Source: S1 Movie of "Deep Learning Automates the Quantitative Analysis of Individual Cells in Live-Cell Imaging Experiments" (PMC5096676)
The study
The authors train deep convolutional neural networks to decide which pixels of a microscope image belong to which individual cell, in bacteria and in several mammalian cell types, and test how well the resulting outlines serve for following cells over time.

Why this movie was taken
It is the raw, unprocessed input for the bacterial test, in which cells are outlined, tracked from frame to frame and measured. It shows live Escherichia coli in a single panel by phase contrast, with no fluorescent marker and no colour code; bacteria appear dark on a grey background. The paper names strain MG1655 for its training images; that this movie shows the same strain is likely but not stated. No drug or other treatment is mentioned, and the growth medium and mounting are not given. There are 19 frames, with a printed clock from 0 to 90 min (about 5 min per frame if evenly spaced). Scale bar 2 µm.

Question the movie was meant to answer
What happens to the size, number and arrangement of individual bacteria over time, and does this differ between cells or between places in the field?

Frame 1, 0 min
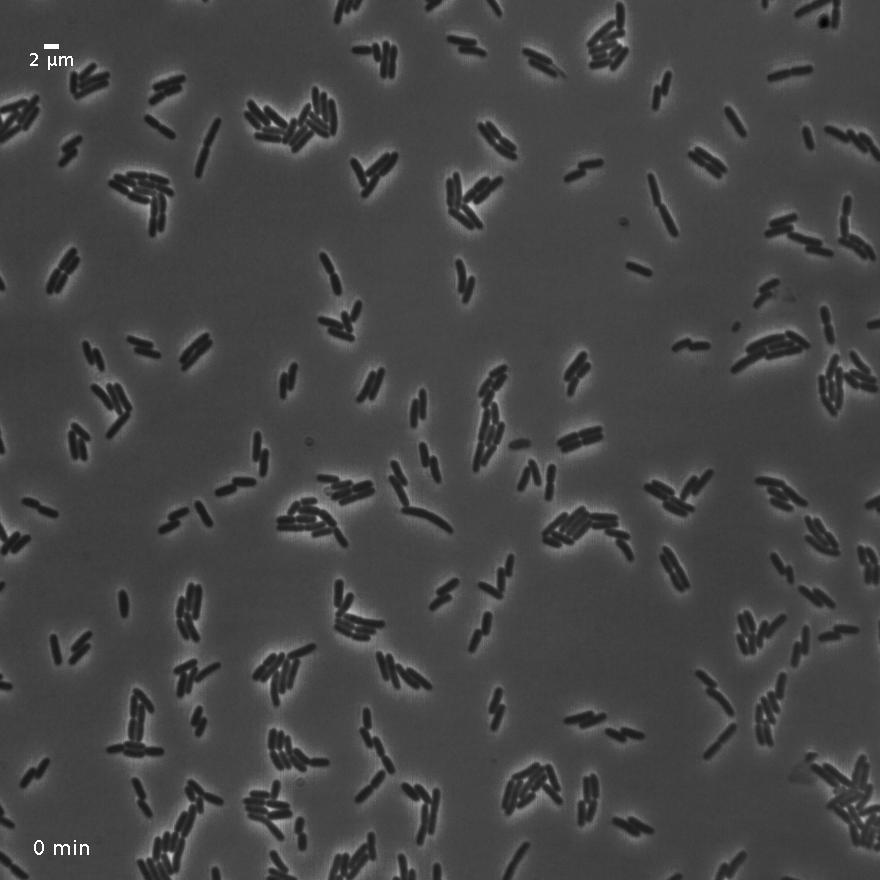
These are live *Escherichia coli*, rods that show dark in phase contrast because their protein- and ribosome-packed cytoplasm is denser than the surroundings. From other work, each rod lengthens by inserting new peptidoglycan along its side wall at nearly constant width. It copies and separates its chromosome, then an FtsZ ring at mid-cell directs a septum that splits it into two similar daughters. Non-swimming daughters confined to a surface stay where they are born, so each founder builds a clonal microcolony. The movie will test whether size, number and packing change alike in every cell and place.

The population already seems to be dividing: most rods are about 3–4 µm long, and many lie in end-to-end pairs or show a mid-cell notch, as expected of unsynchronised cells at different cycle stages. Groups range from singles and pairs to clusters of about a dozen, probably reflecting one to a few earlier divisions, though some may have landed together. Sisters sit in line, at an angle or side by side, suggesting that they hinge and slide after separating. Open space surrounds most groups, so crowding should not yet limit them. Two cells stand out near the centre: a curved rod of about 7 µm that may have delayed division, and a paler short one that may have lost cytoplasm.

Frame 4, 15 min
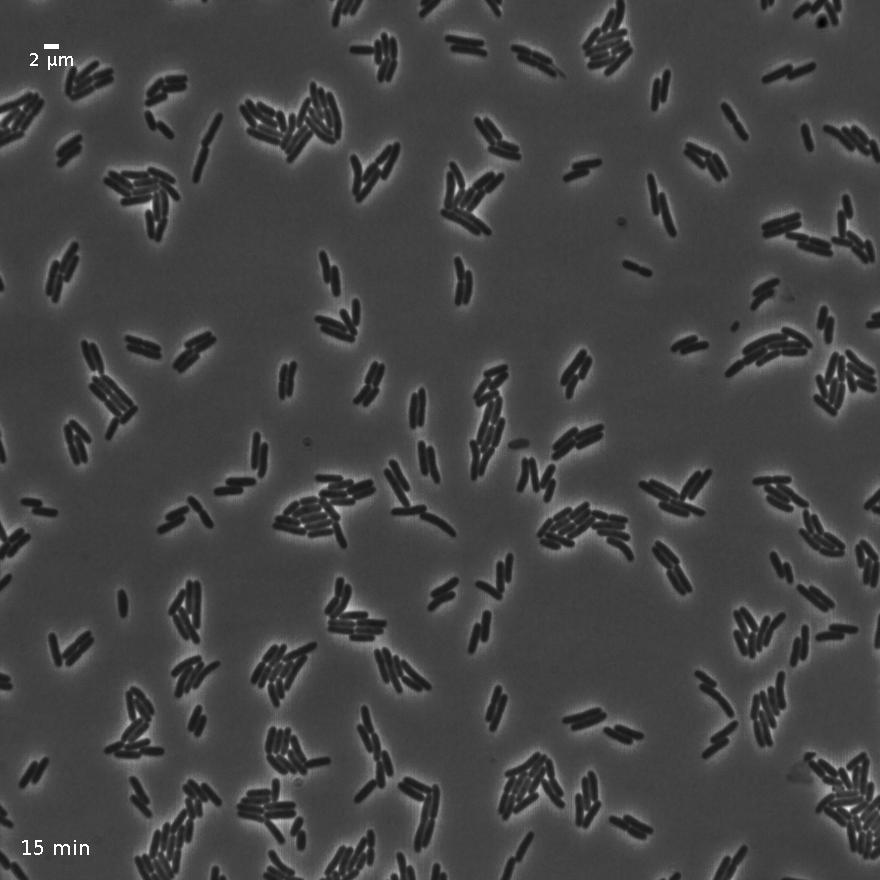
The bacteria are growing and dividing, and many new sisters are changing from a line into side-by-side pairs. Several pairs lengthen by roughly a third in 15 min yet span little more ground, because each sister slides along the other. The rods that met end to end above the centre and the pair beside the central cluster now overlap along their flanks. As elongation pushes sister poles together, a slight misalignment probably lets them slip past, while attraction to each other or the support, or confinement from above, may hold them close.

Other rods are completing division: a straight one toward the lower right splits early and its halves become offset, and one at the upper left separates into a bent pair. The long curved rod has also divided, so its delay was at most temporary.

Growth is not universal. The pale cell stays pale and short, consistent with damage or death, and an isolated normal-looking rod at the left barely elongates, perhaps dormant. Since it has free space, crowding cannot explain its arrest.

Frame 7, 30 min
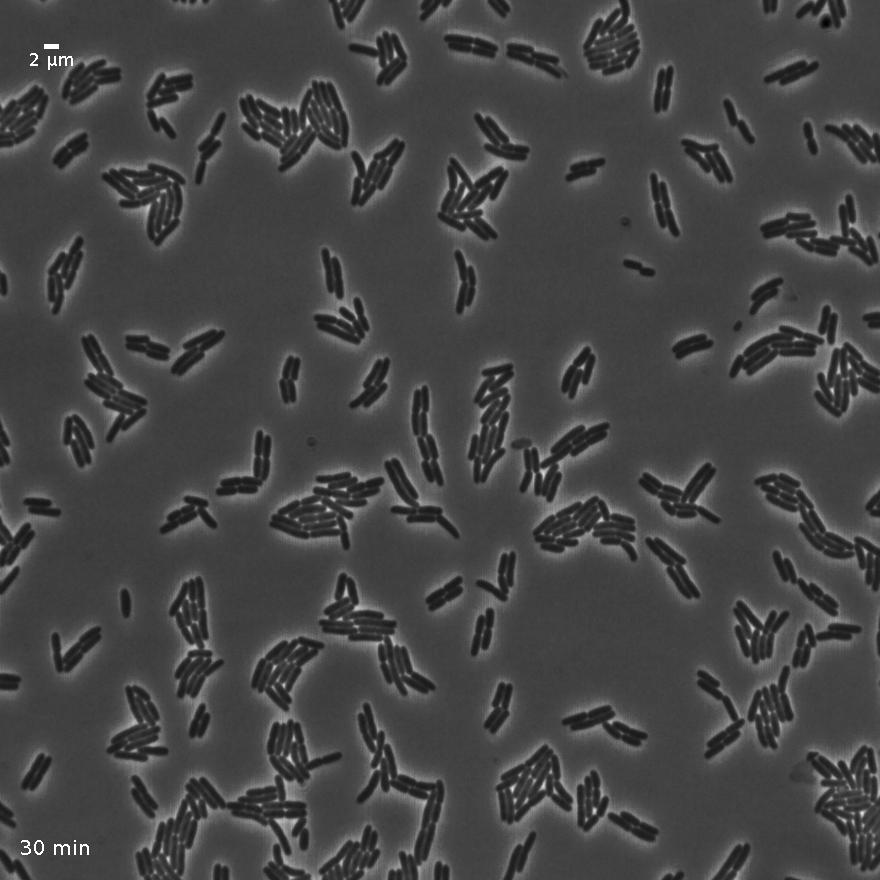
Many pairs are completing another division, and because both sisters often split within minutes of each other, they become blocks of four, two abreast and two long. Several pairs around the centre do this by 25–30 min, as expected if sisters inherit similar size and cell-cycle stage. The match is loose, since some pairs toward the left edge are still two cells. Total cell length rises by about 30% in these 15 min, as it did in the first 15, so the population doubles its length in roughly 40 min. The average cycle is probably close to that, since many of the pairs were already separate at the start.

Division also gives a growing line of cells a place to bend. A long rod jutting from a cluster below the centre splits between 20 and 25 min and its outer half swings sideways, while the bent daughter of the long curved rod divides and one half slips beneath its neighbour. The septum probably acts as a weak hinge as elongation pushes the halves.

Expanding families now touch, so some clusters will mix lineages. The pale cell and the solitary left-hand rod remain undivided, strengthening the case for arrest.

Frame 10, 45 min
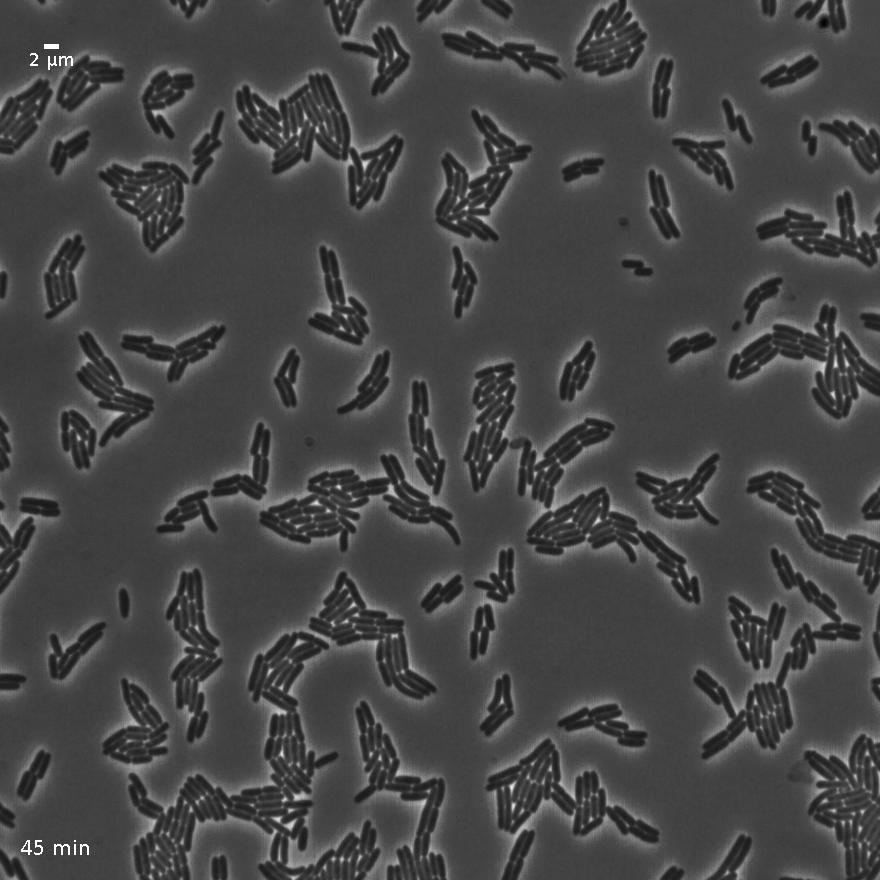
The bacteria keep elongating and dividing, but the main change is that neighbouring families now push against each other. Two four-cell families left of the centre meet, the large central cluster touches groups on both sides, and patches below it join into an arch. Daughters fold into open angles as well: in the upper-left cluster the notch between two arms fills with cells.

Growing against a neighbour also bends cells. A paired group right of the central cluster becomes about four cells whose inner members curve where they press on the cells below, while a rod at that group's free edge bows as it lengthens. Their walls probably flex under load.

Division timing varies. A rod jutting from a lower cluster splits by 35 min and its inner half turns steeply, yet many isolated blocks of four stay at four, as expected mid-cycle. The solitary left-hand rod is still arrested, and growing neighbours now press on the pale cell.

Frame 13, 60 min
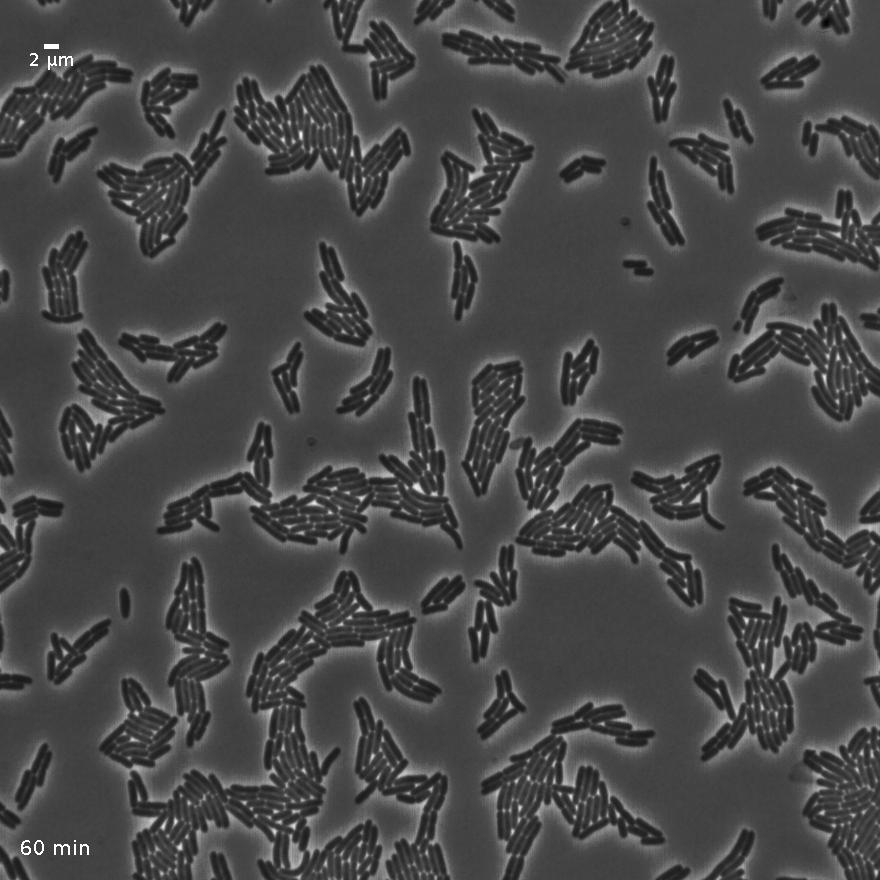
The bacteria are still elongating and dividing at close to their earlier pace. Total cell length rises by about 27% over this interval, against 29–32% in each earlier one, so any slowing is slight. Families with open space around them and densely packed clusters lengthen by almost the same fraction, so contact is not measurably holding elongation back.

Isolated blocks of four now begin their next division, each on its own schedule. The blocks left of and below the centre, four cells since about 25–30 min, split one cell after another from 50 min and hold about six or seven by 60 min. Younger blocks, such as one toward the right that reached four only at about 40 min, lengthen by about a quarter and stay at four, as expected mid-cycle. Division within a family is therefore only loosely synchronised.

Growth also joins more families: two clusters at the upper left merge, two at the lower right fuse, and the arch's left arm packs against its apex by 55 min.

Pushing also turns cells. The short rod jutting from the cluster below the arch swings upright, probably levered by growing neighbours, and a rod at the left is turned across its neighbours' poles and bows.

The solitary left-hand rod stays arrested, and a pair of short cells right of centre, the daughters of a single rod, lengthens by only about a tenth, so slow growth is not unique to one cell.

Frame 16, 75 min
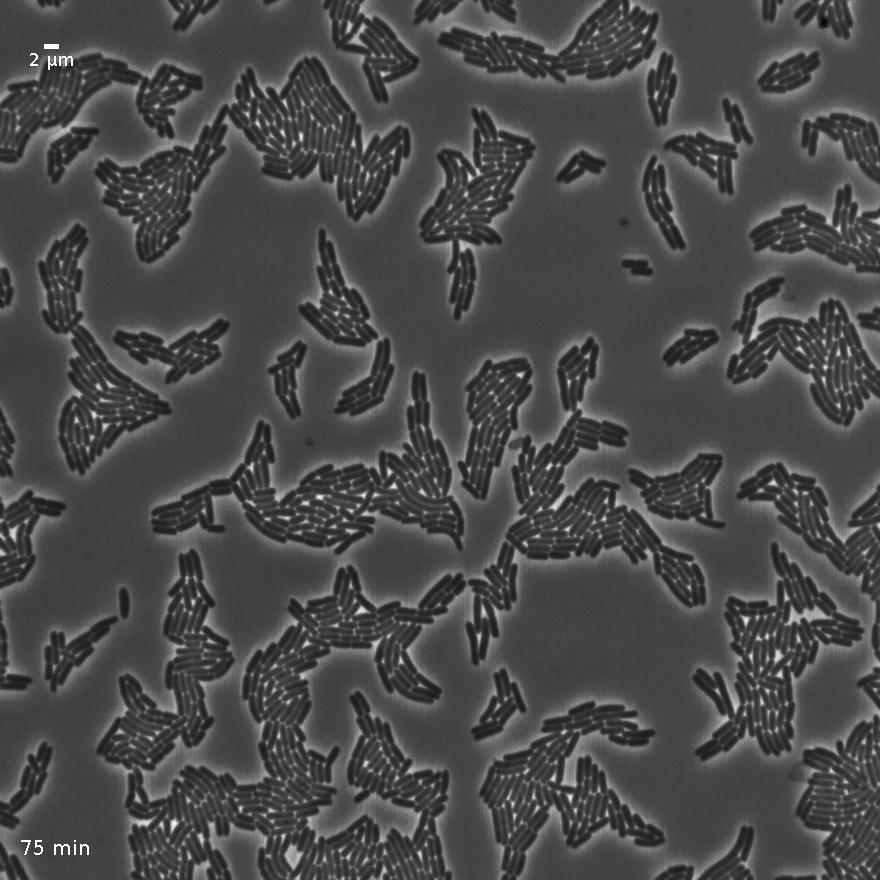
The bacteria are now dividing faster than they are elongating, so cells are becoming shorter. Cell number rises by about a third over this interval while total length rises by about a quarter, and the typical cell falls from about 3.4 to 3.1 µm. Elongation itself has begun to slow, and it does so to the same degree in isolated families and packed clusters, so local crowding cannot be the main cause. Several isolated families, such as the block toward the right that held four cells at 60 min, split into about eight, while a smaller family toward the upper right lengthens by less than a fifth and stays at four. In other *E. coli* cultures, cells entering a nutrient-limited phase can complete divisions while their growth is being shut down, and so become smaller (PMC4717247); something similar may be starting here, although these cells are still elongating and the cause of slowing is untested. Small daughters also appear inside dense clusters, so contact does not block septation.

Growth also bridges narrow gaps. The arch reaches the isolated block on its right by 70 min, two families at the left join end to end, and crosswise cells in the arch's left arm turn and pack together, nearly closing a gap. Elsewhere misaligned cells leave small enclosed pockets.

The solitary left-hand rod still does not divide. The short pair right of centre grows by only about a tenth, yet one of the two pinches at its middle and becomes two, so slow growth there delays division without stopping it.

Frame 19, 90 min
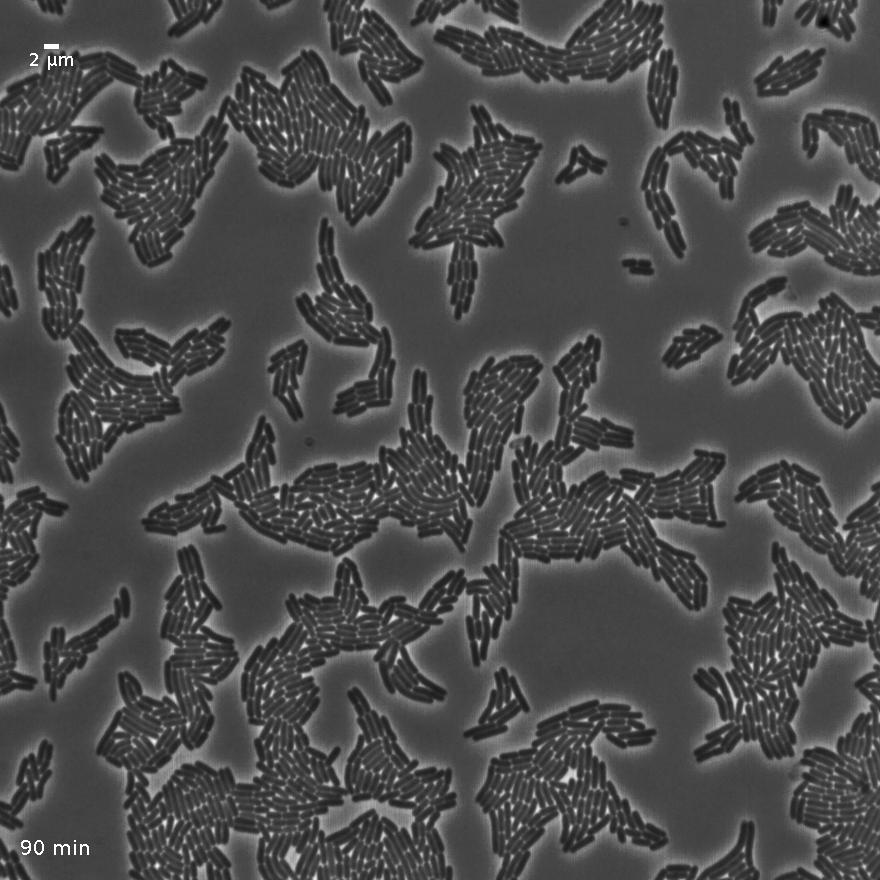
The bacteria are elongating more slowly, but they are still growing, and that growth joins families and packs cells more tightly. Total length rises by about 18% over this interval, a doubling time of roughly 60 min against about 40 min at the start, while number rises by about a quarter. Free-standing families left of, below and right of the centre keep lengthening by about a fifth, as packed clusters do, so the slowing is shared across the field and local crowding cannot be blamed; a common limit such as nutrient or oxygen remains a guess.

Where gaps were already narrow, small pushes and turns close them. The winged family right of the large central group nearly touches it at 85 min and is packed against it by 90, with obliquely turned cells filling the junction. Two upper-right families meet into an arch, and two at the left enclose a wedge. Inside the lower-right cluster, growing cells fill most of the pockets and leave some rods fanned around a point, while a pair on its flank bows.

The solitary left-hand rod remains undivided although a neighbouring family reaches it at about 80 min and slides a cell along its side, and the three short cells right of centre hardly lengthen. Across 90 min, shared slowing thus coexists with persistent individual differences, while packing depends strongly on local neighbours.

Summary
*Escherichia coli* grows by lengthening at nearly constant width and splitting at mid-cell. Non-swimming daughters stay together, so elongation drives both family size and local pushing. At 0 min, rods of about 3–4 µm lay as singles, pairs and clusters, many already dividing. By 15 min, many end-to-end sisters had slid side by side, as *E. coli* also does on agar, where the surface beneath influences the arrangement (PMC2818839); by 30 min, near-synchronous divisions had made blocks of four. From 45 min, families collided, and cells bent, turned and filled gaps between neighbours. Total cell length doubled about every 40 min for most of the first hour, then slowed to about 60 min by the end, equally in isolated and packed families, so local crowding cannot be the main cause. Nutrient or oxygen shortage is possible but untested. Division slowed less, leaving cells shorter by 75–90 min, while families joined into branching patches, still apparently one layer thick. The pale cell and the solitary left-hand rod never visibly divided. The MreB- and FtsZ-guided machinery that normally directs elongation and division is known from other work, not seen here.

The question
The movie answers most of it. The outlines show about 400 cells at 0 min and 1,770 at 90, a rise of about four and a half times; several isolated pairs become nine or ten cells. Typical length first rises slightly, from about 3.2 to 3.7 µm at 20 min, and falls to about 3 µm by 90, mostly after 60 min. Arrangement changes from scattered pairs (0) to blocks (30), touching families (45) and packed patches (75–90). Cells differ: most divide repeatedly, a few families grow slowly, and the solitary rod stays single. Place clearly affects packing and contact but not measurably growth: in each 15-min interval, isolated and packed families lengthen by nearly the same fraction (about 30% early, 21% late). Few families remain isolated at the end, so a small late effect could be missed. Cell-by-cell rates need lineages, especially in dense clusters, where 5-min sampling makes identities harder to follow.

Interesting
1. Division outpaces elongation late, including in open space (60–90 min). Cells may be finishing committed divisions as growth slows, as in nutrient-limited cultures (PMC4717247). I am confident of the slowing and fairly confident of the shortening, but not of their cause. Test: measure lineages under fresh-medium flow, with DNA and FtsZ labels.

2. The solitary left-hand rod lengthens by only about 5% in 75 min and stays undivided, while the slow cell right of centre divides: one cell at 0 min, two by about 15 and three by about 70, with less than a doubling of total length in 90 min. Dormancy, damage or inherited slow growth could explain such differences. The phenotypes are clear; the causes are not. Test: viability and membrane-potential dyes, then fresh medium.

3. Dense patches contain aligned domains, fans and small persistent pockets (75–90 min). Growth pressure may align rods while colliding families leave mismatches; single-layer *E. coli* colonies elsewhere break into aligned microdomains with orientation defects as they grow (PMC6180060). This is moderately likely. Test: map orientation and lineage, then vary confinement, surface adhesion or cell length.

